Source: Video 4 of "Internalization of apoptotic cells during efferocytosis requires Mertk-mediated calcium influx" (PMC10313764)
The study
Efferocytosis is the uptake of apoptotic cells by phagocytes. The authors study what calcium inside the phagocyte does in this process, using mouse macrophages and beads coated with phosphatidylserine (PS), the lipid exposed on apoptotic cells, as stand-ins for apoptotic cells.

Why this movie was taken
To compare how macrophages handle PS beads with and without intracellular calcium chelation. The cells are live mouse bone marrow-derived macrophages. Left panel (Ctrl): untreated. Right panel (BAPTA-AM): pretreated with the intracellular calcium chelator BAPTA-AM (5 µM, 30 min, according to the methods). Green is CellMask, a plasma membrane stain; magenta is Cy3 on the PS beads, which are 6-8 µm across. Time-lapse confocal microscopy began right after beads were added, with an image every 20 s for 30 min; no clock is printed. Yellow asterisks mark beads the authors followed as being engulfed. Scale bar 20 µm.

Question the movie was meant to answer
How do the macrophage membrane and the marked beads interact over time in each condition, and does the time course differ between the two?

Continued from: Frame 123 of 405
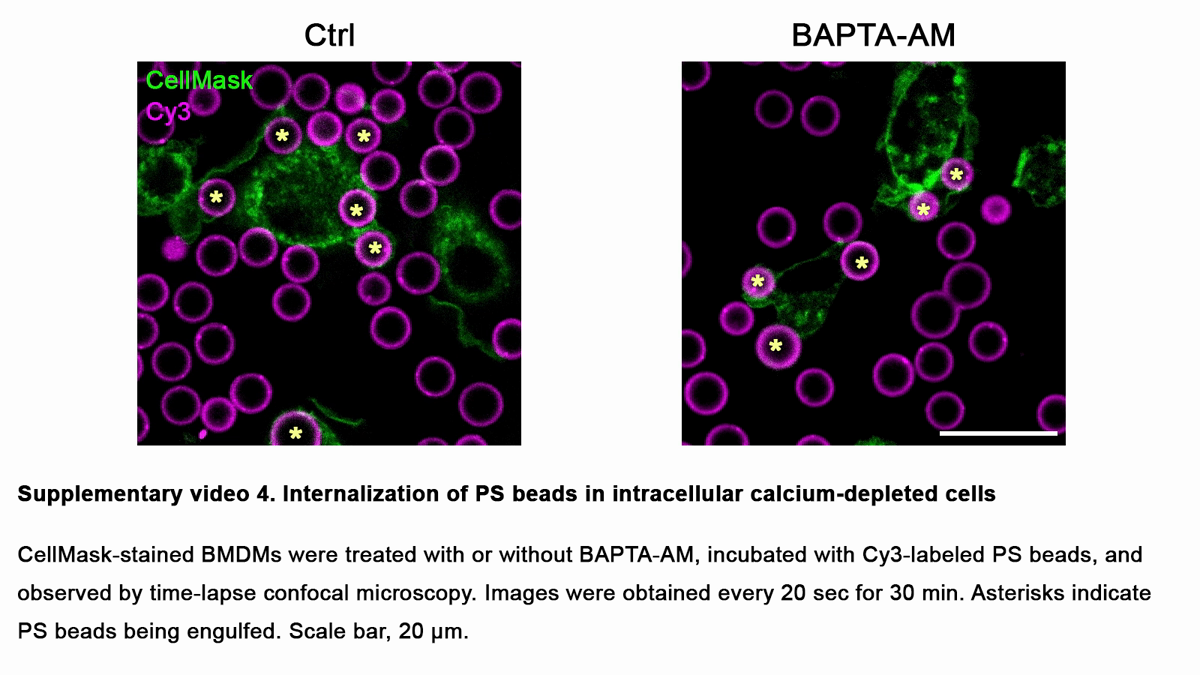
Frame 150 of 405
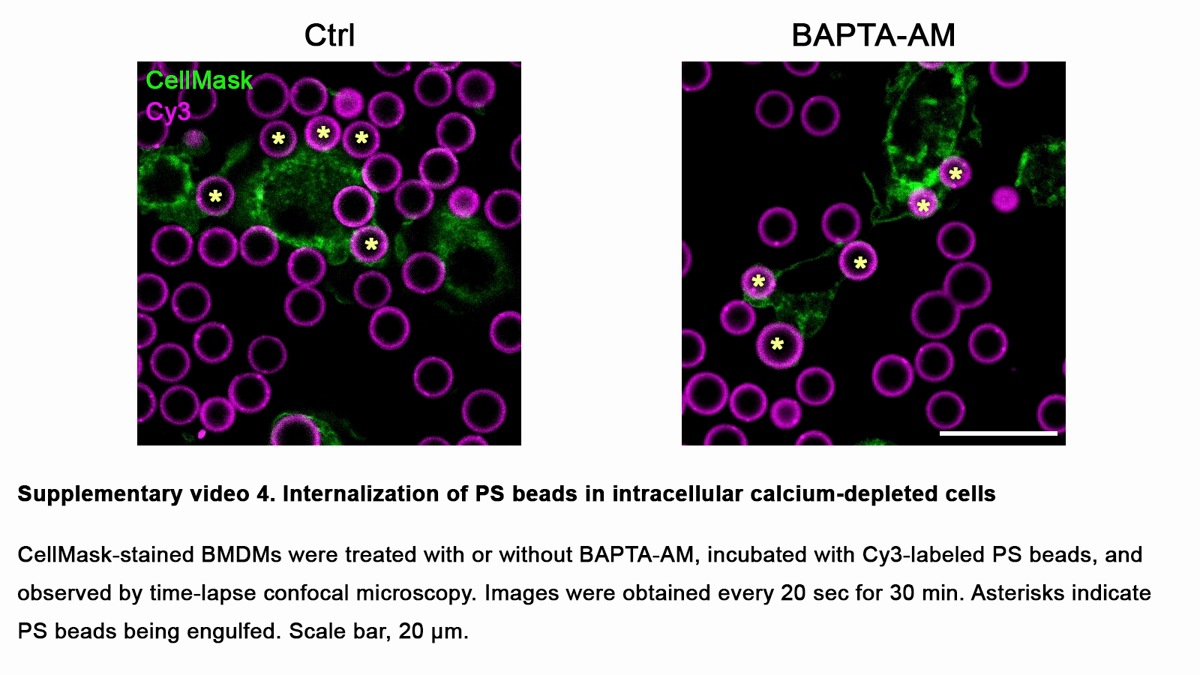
The control macrophages have probably finished taking up their first two beads, while none of the five chelated-cell beads has reached that point. The lower control cell's bead loses its mark about seven minutes after gaining it, and the large cell's edge-bound bead after five. I take a removed mark to mean completed engulfment, though the legend does not say so; in the study's companion movie of J774A.1 macrophages, marks likewise disappear once beads lie inside the cell outline. Both beads had been edged by CellMask for about four minutes, and the edge-bound one now sits within the cell's margin with membrane outside it.

The bead between the large cells moves about 1 µm inward, wholly ringed by CellMask, and another bead is newly marked above the large cell.

Under BAPTA-AM, the first bead has stayed marked for over nine minutes. The thin cell's side beads also keep nearly complete CellMask rims, in place for about five minutes, without losing their marks or moving more than about 0.3 µm. This is the first timing difference, and it suggests that calcium buffering slows final sealing or internalization more than attachment, ruffling or cup extension.

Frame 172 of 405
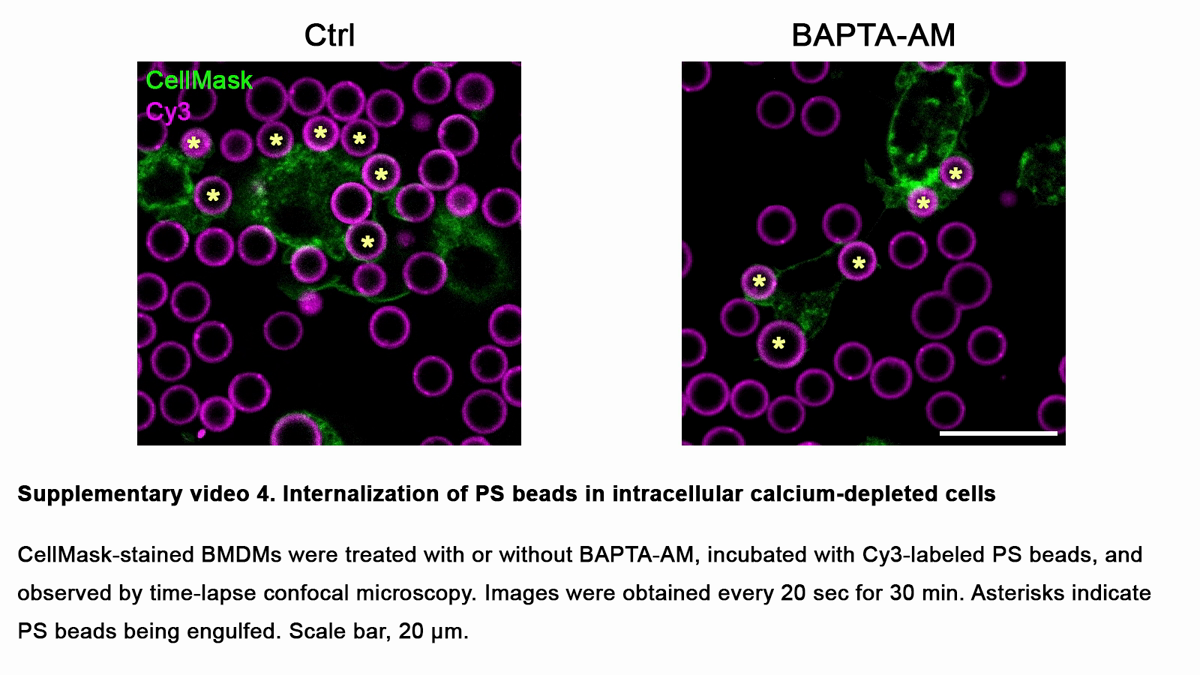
The control macrophages are recruiting more beads and making a large new fold, while the chelated macrophages hold theirs without visible progress. Control gains two marks over about a minute and a half, one on the large cell's upper flank and one beside its left neighbour, and membrane comes to edge nearly the whole profile of each within about a minute of marking. The bead between the large cells, already ringed by CellMask, moves almost 1 µm farther inward, well beyond the shift of free beads, which fits a phagosome being drawn in. Beneath the large cell, a short CellMask-positive arc lengthens within about a minute into a thin, wavy sheet edge roughly 20 µm long, fast enough for actin-driven protrusion. It runs below several beads and encloses none, but an unmarked bead above it moves about 1.7 µm toward the cell, so the sheet may be sweeping cargo in.

Under BAPTA-AM, all five beads keep their marks and nearly fixed positions, the first now for about 11 minutes. The larger cell retracts its long thin folds and remakes shorter ones near its tip. Membrane turnover without completed uptake strengthens the case for a late-step delay.

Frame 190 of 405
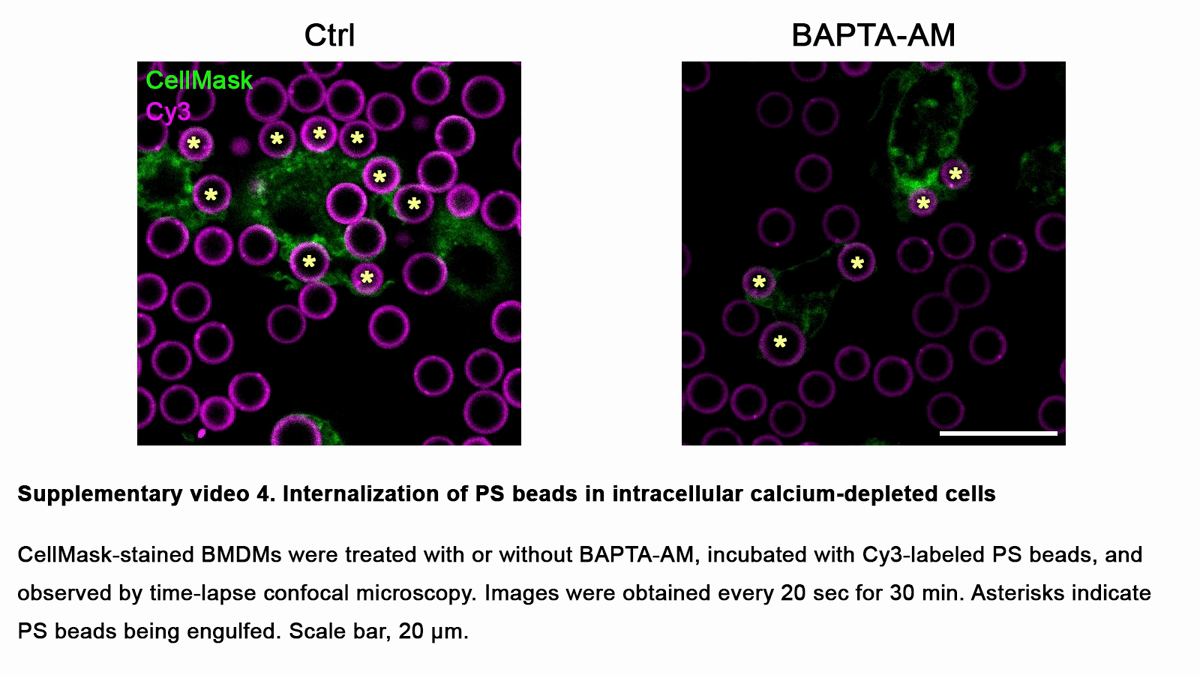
The control macrophages have probably completed a third uptake while starting three more, whereas the chelated cells still hold all five marked beads. The bead between the two large control cells loses its mark about six minutes after gaining it, similar to the first two, and close to five minutes after CellMask first ringed it. Its ring persists as it shifts slightly farther toward the large cell, so a cup closed in section has probably become a phagosome.

The long sheet beneath that cell breaks into shorter folds as two beads beside it gain marks. CellMask now hugs most of the rim of one and cradles the underside of the other, so the ruffle I called exploratory was probably productive. A faint unmarked Cy3 patch has also appeared within the large cell's outline, probably a bead above or below the plane.

Under BAPTA-AM, the first bead has stayed marked for over 12 minutes. Cy3 dims on free and attached beads alike, and CellMask with it, so this is an imaging change rather than phagosome maturation. The marked beads' rims are mottled with overlapping CellMask, so membrane has wrapped them without finishing, which points to sealing or inward movement as the delayed step.

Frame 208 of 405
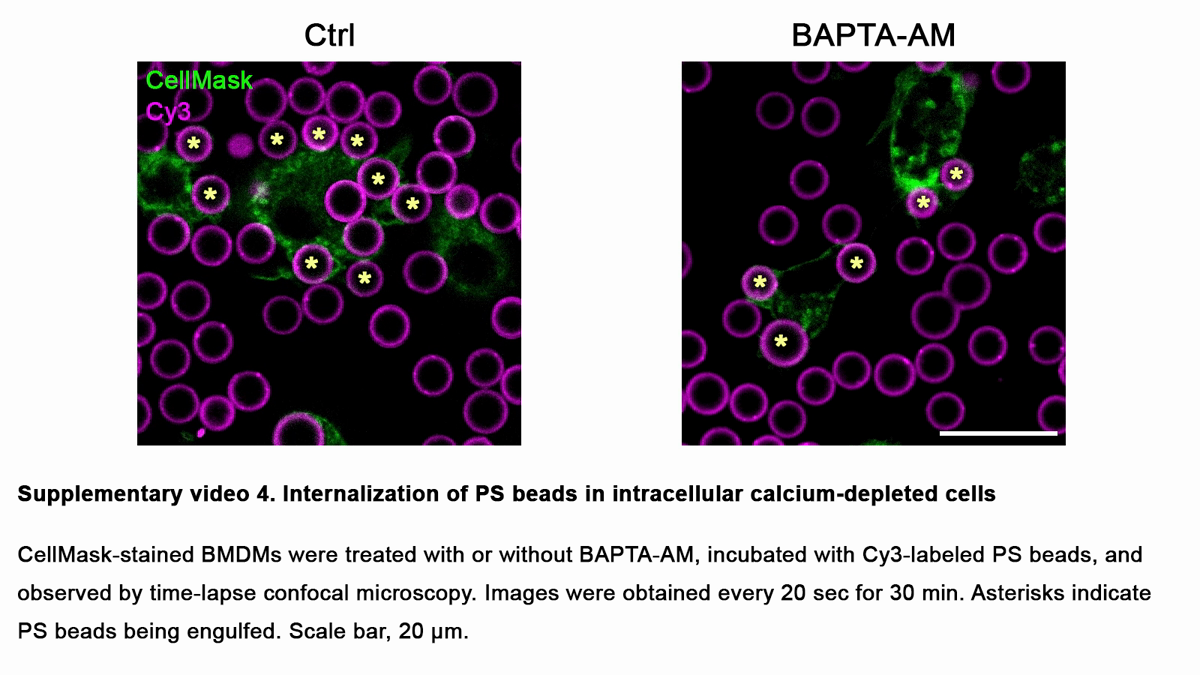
The chelated macrophages look stalled partway through engulfment. All five beads keep their marks, the first now for about 14 minutes, and none moves clearly inward. CellMask rims persist even on the thin cell's two side beads, where the optical section lies near their middles, while free beads stay thin-rimmed without it. Wrapping is therefore advanced, while sealing or inward movement lags. The larger cell also shows brighter internal CellMask patches, probably endocytosed or folded membrane, although Cy3 brightens on every bead too, so part of that gain is an imaging change. Out-of-focus Cy3 appears at its upper edge, probably another bead arriving.

In control, all nine marks also remain, with no further completion, but a new cup closes in section. Beneath the large cell, folds draw in until CellMask rings one of the newly marked beads completely, about two minutes after it gained its mark. Its neighbour opens from a disc into a ring, implying vertical movement, with membrane along only one side. Over the large cell's body, the unmarked Cy3 patch grows stronger in place, as if a bead were slowly entering the plane.

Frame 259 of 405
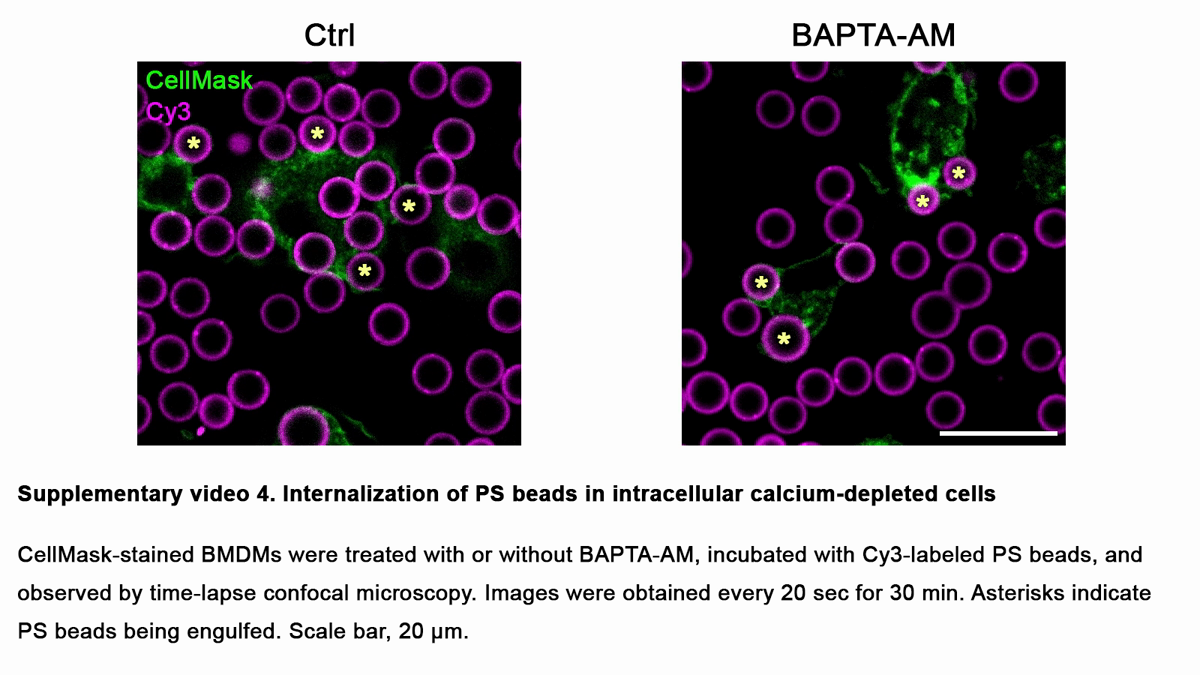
The control macrophages have entered a burst of probable completions, while chelated cells have completed only their first. Five of nine control beads lose their marks in under four minutes; one of five does so under BAPTA-AM, at the thin cell's far tip, 12 minutes after marking and about 10 after CellMask ringed it. Chelation therefore probably slows completion rather than blocking it. The first chelated bead is still marked after nearly 18 minutes. Control is not uniformly fast, however: three of the five took about nine to eleven minutes.

Beneath the large control cell, the ringed bead moves almost 2 µm toward the cell body before losing its mark, and CellMask brightens along the fold below it. An unmarked bead leaves focus, then probably returns closer against that fold, perhaps carried by membrane. The unmarked beads differ in their coats: two are ringed by CellMask and one mostly edged, but two above the large cell touch membrane only on their cell-facing side, so their uptake rests on the mark alone unless they were wrapped out of plane. The larger chelated cell still extends folds, so its delay is not a general loss of motility.

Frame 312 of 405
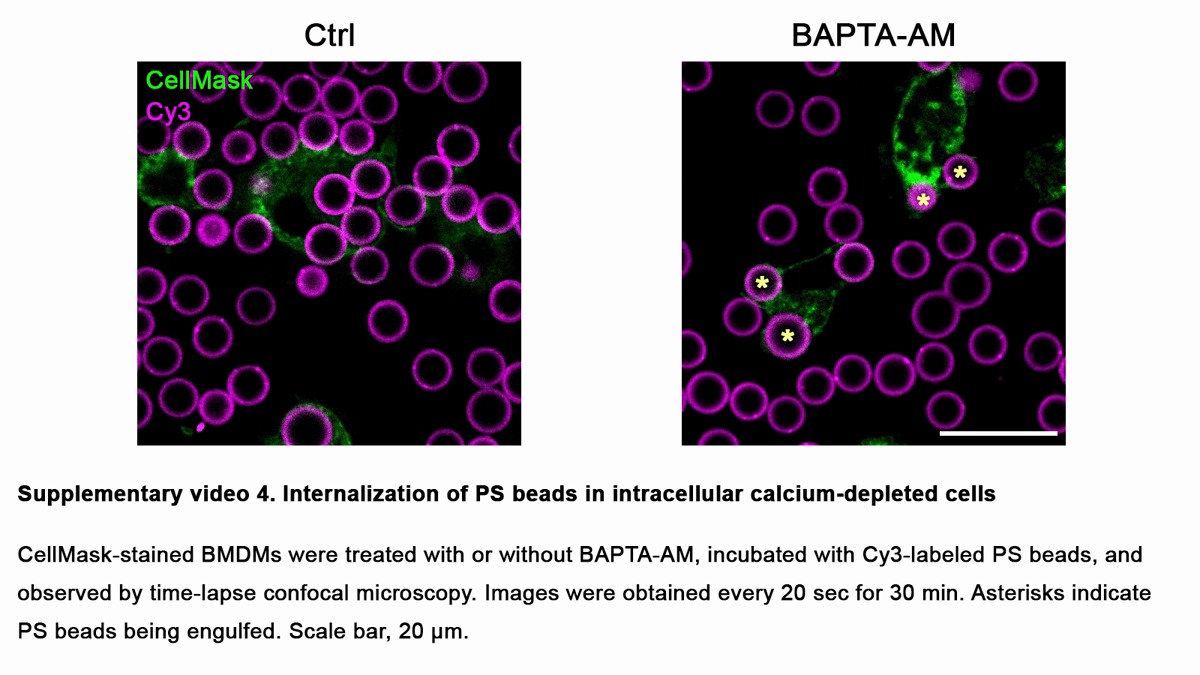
The control macrophages have now probably completed every uptake the authors followed, while the chelated cells remain mid-engulfment. The last four of twelve control marks disappear one after another over about two minutes. One of them, between the large cell and its right neighbour, becomes ringed by CellMask just over a minute before losing its mark and moves almost 1 µm inward; another shows membrane only on its cell-facing side. Under BAPTA-AM, four of five beads are still marked, the first after nearly 22 minutes and the larger cell's pair after roughly 16.

The large control cell also appears to carry earlier cargo deeper: a previously ringed bead at its lower margin moves about 2 µm toward the cell body, more than free beads shift, and neighbouring taken-up beads move about 1 µm. This fits phagosomes being transported inward. The fold beneath that cell then fades, as expected once a cup retracts, but an adjacent unmarked bead leaves focus too, so my idea that membrane was carrying it inward weakens.

In the chelated cells, ringed beads shift about half a micrometre at most. Calcium buffering therefore seems to delay sealing or inward movement after wrapping, though mark removal remains the main evidence, from very few cells.

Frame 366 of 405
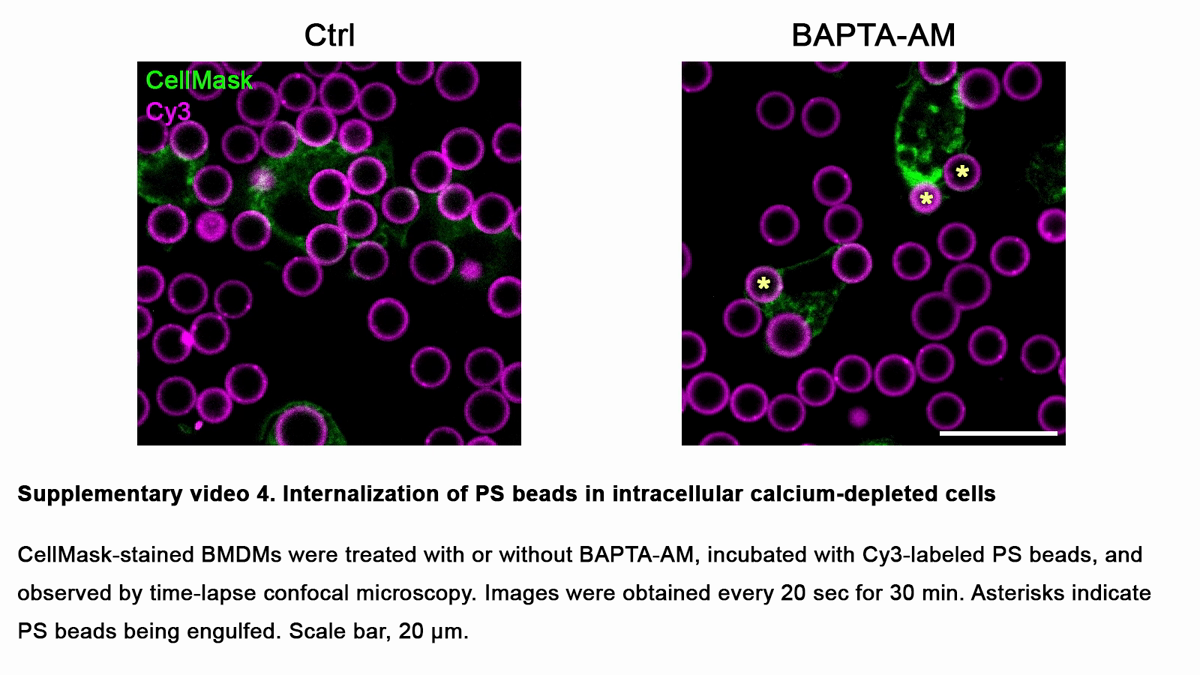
The chelated macrophages appear to complete a second uptake, but slowly. The thin cell's largest bead loses its mark early in this interval, about 19 minutes after gaining it, while its position and its complete but uneven CellMask rim hardly change. Completion is therefore delayed rather than abolished, probably because sealing or inward movement needs calcium signals that BAPTA-AM blunts, though the single plane cannot show which. In earlier work, blocking calcium entry through CRAC channels likewise delayed cup closure on PS beads (PMC7603501). Three of five beads remain marked, the first for about 26 minutes, so the gap from control keeps widening. A new bead comes into focus against the larger cell's upper edge, probably settling, and gains no mark.

In control, no new mark appears. The large cell's beads shift together by about 1 µm, more than most free beads, which suggests the cell holds them but does not show further inward transport. The lower cell still caps its bead with CellMask and extends a thin fold beside it, so membrane ruffling continues after probable uptake.

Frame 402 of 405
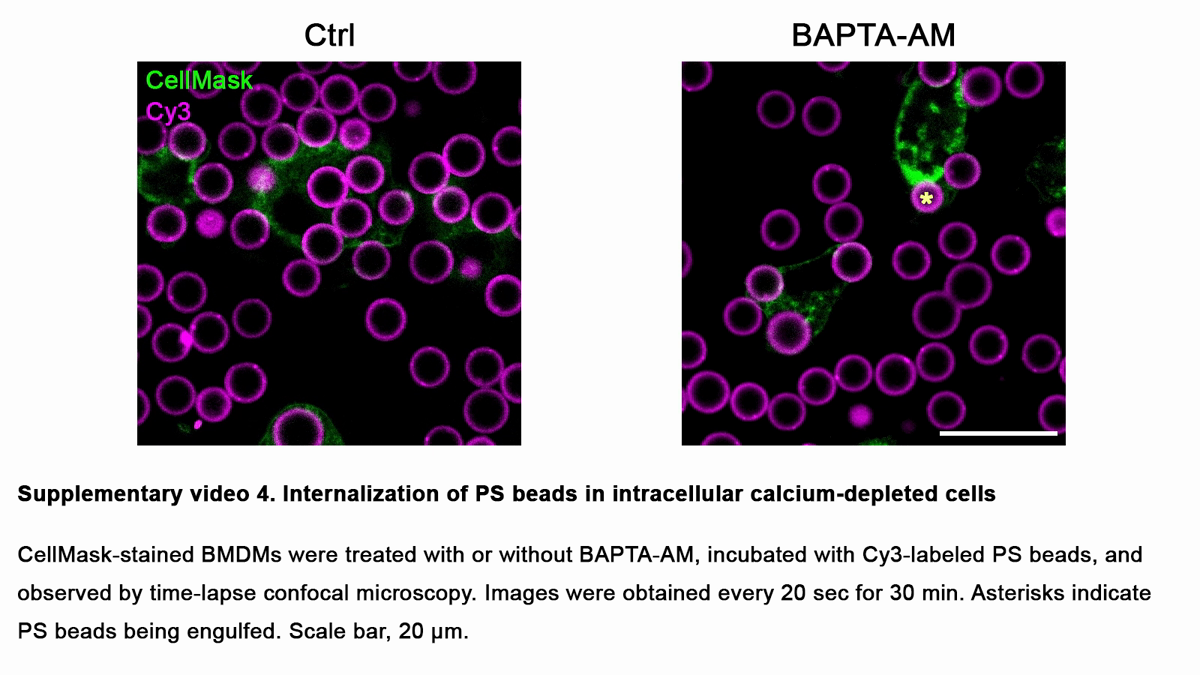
The chelated macrophages are slowly catching up, which favours a delay in uptake over a block. The thin cell's first bead loses its mark early in the interval, almost 26 minutes after gaining it. One of the larger cell's pair follows two minutes later, after roughly 22. Neither bead moves appreciably: the first keeps the CellMask-overlapped rim it has carried for most of the movie, while the other is edged by thinner, partial membrane. Completion therefore probably involves a step out of this plane, such as sealing of an already extended cup, though the mark is the main evidence. The last bead stays at the folded tip, covered by membrane but unfinished after about 23 minutes. Residual or recovering calcium signals could be enough for slow closure.

In control, no new uptake is marked. The large cell's central beads shift together by up to about 1 µm while short CellMask folds form along its lower margin, so it remains motile after probable uptake. The unmarked Cy3 disc within its outline has kept strengthening, probably a bead still moving into the plane. Overall, control completed all twelve followed uptakes much earlier, while contact, ruffling and membrane wrapping occurred in both conditions; only two chelated cells support that contrast.

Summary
PS beads bind macrophages in both conditions, and CellMask-positive membrane spreads around many of them. I take each asterisk's disappearance as probable completion of engulfment; the legend does not say so, but in the study's companion J774A.1 movie marks go once beads lie inside the cell. Chelated macrophages earned the first mark at about 1.3 min and control at 2.7 min; by 7.5 min control had six and BAPTA-AM five. The thin chelated cell was already cupping two beads at the start, and membrane ringed both in this plane by about 5–6 min, comparable with control's first rings at about 6 min. Control completed its first two uptakes by 10 min, all twelve by 22 min, each 4–11 min after marking. Chelated cells took 12, 19, 22 and 26 min for four beads; one was unfinished at 30 min. Chelation therefore slowed completion without abolishing it, while binding, ruffling and cup extension continued. From 3.7 to 30 min the thin cell's beads still crept roughly 1–4.5 µm inward while most free neighbours stayed put, so slow pulling or cell contraction continued.

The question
Largely yes. The time course differs after wrapping: at 9 min (frame 123) six control and five chelated beads are marked; at 15 min (frame 208) control has completed three while chelated cells hold all five; at 30 min (frame 402) only a chelated bead remains marked. CellMask spreads over the marked beads' visible rims at similar delays in both conditions, usually within about 3 min of marking, so the slowed step probably follows cup extension: sealing out of plane or internalization. One plane cannot separate these, and transfer of dye to the bead could mimic part of a rim. Five control beads lost their marks without a complete visible ring. The conclusion rests on the authors' marks, two chelated cells and one field per condition, with unequal bead supply.

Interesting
1. Wrapping and completion come apart under chelation. Where control beads were ringed by CellMask, marks went about 1–8 min later, mostly 3–5; chelated beads kept theirs for 10 to over 20 min after ringing, and stayed at the cell's corners while several ringed control beads moved about 5 µm inward. Sealing may need calcium, as blocking CRAC-channel calcium entry delays cup closure in other work (PMC7603501); cell shape may contribute. Confidence: moderate for the lag, low for its cause. Test: 3D imaging of many cells, with an outside-only bead label to separate closure from transport.

2. The larger chelated cell narrows and gathers bright CellMask patches near its bead-bearing tip (frames 208, 402), while the large control cell dims. Chelation could impair membrane recycling or delivery to cups; focus, bleaching or folding could also explain it. Confidence: low. Test: endosome and exocytosis reporters, including bead-free chelated cells.

3. The large control cell handles many beads at once, and its ruffles appear, collapse and return beside beads later marked, whereas the thin chelated cell's cups creep tightly along its beads. Efferocytosis may use both repeated probing and zippering, with calcium perhaps favouring the ruffling mode. Confidence: moderate for the two forms, low for a calcium role, since the cells differ in shape. Test: F-actin and calcium reporters with beads added singly, PS-free beads and Rac inhibition.

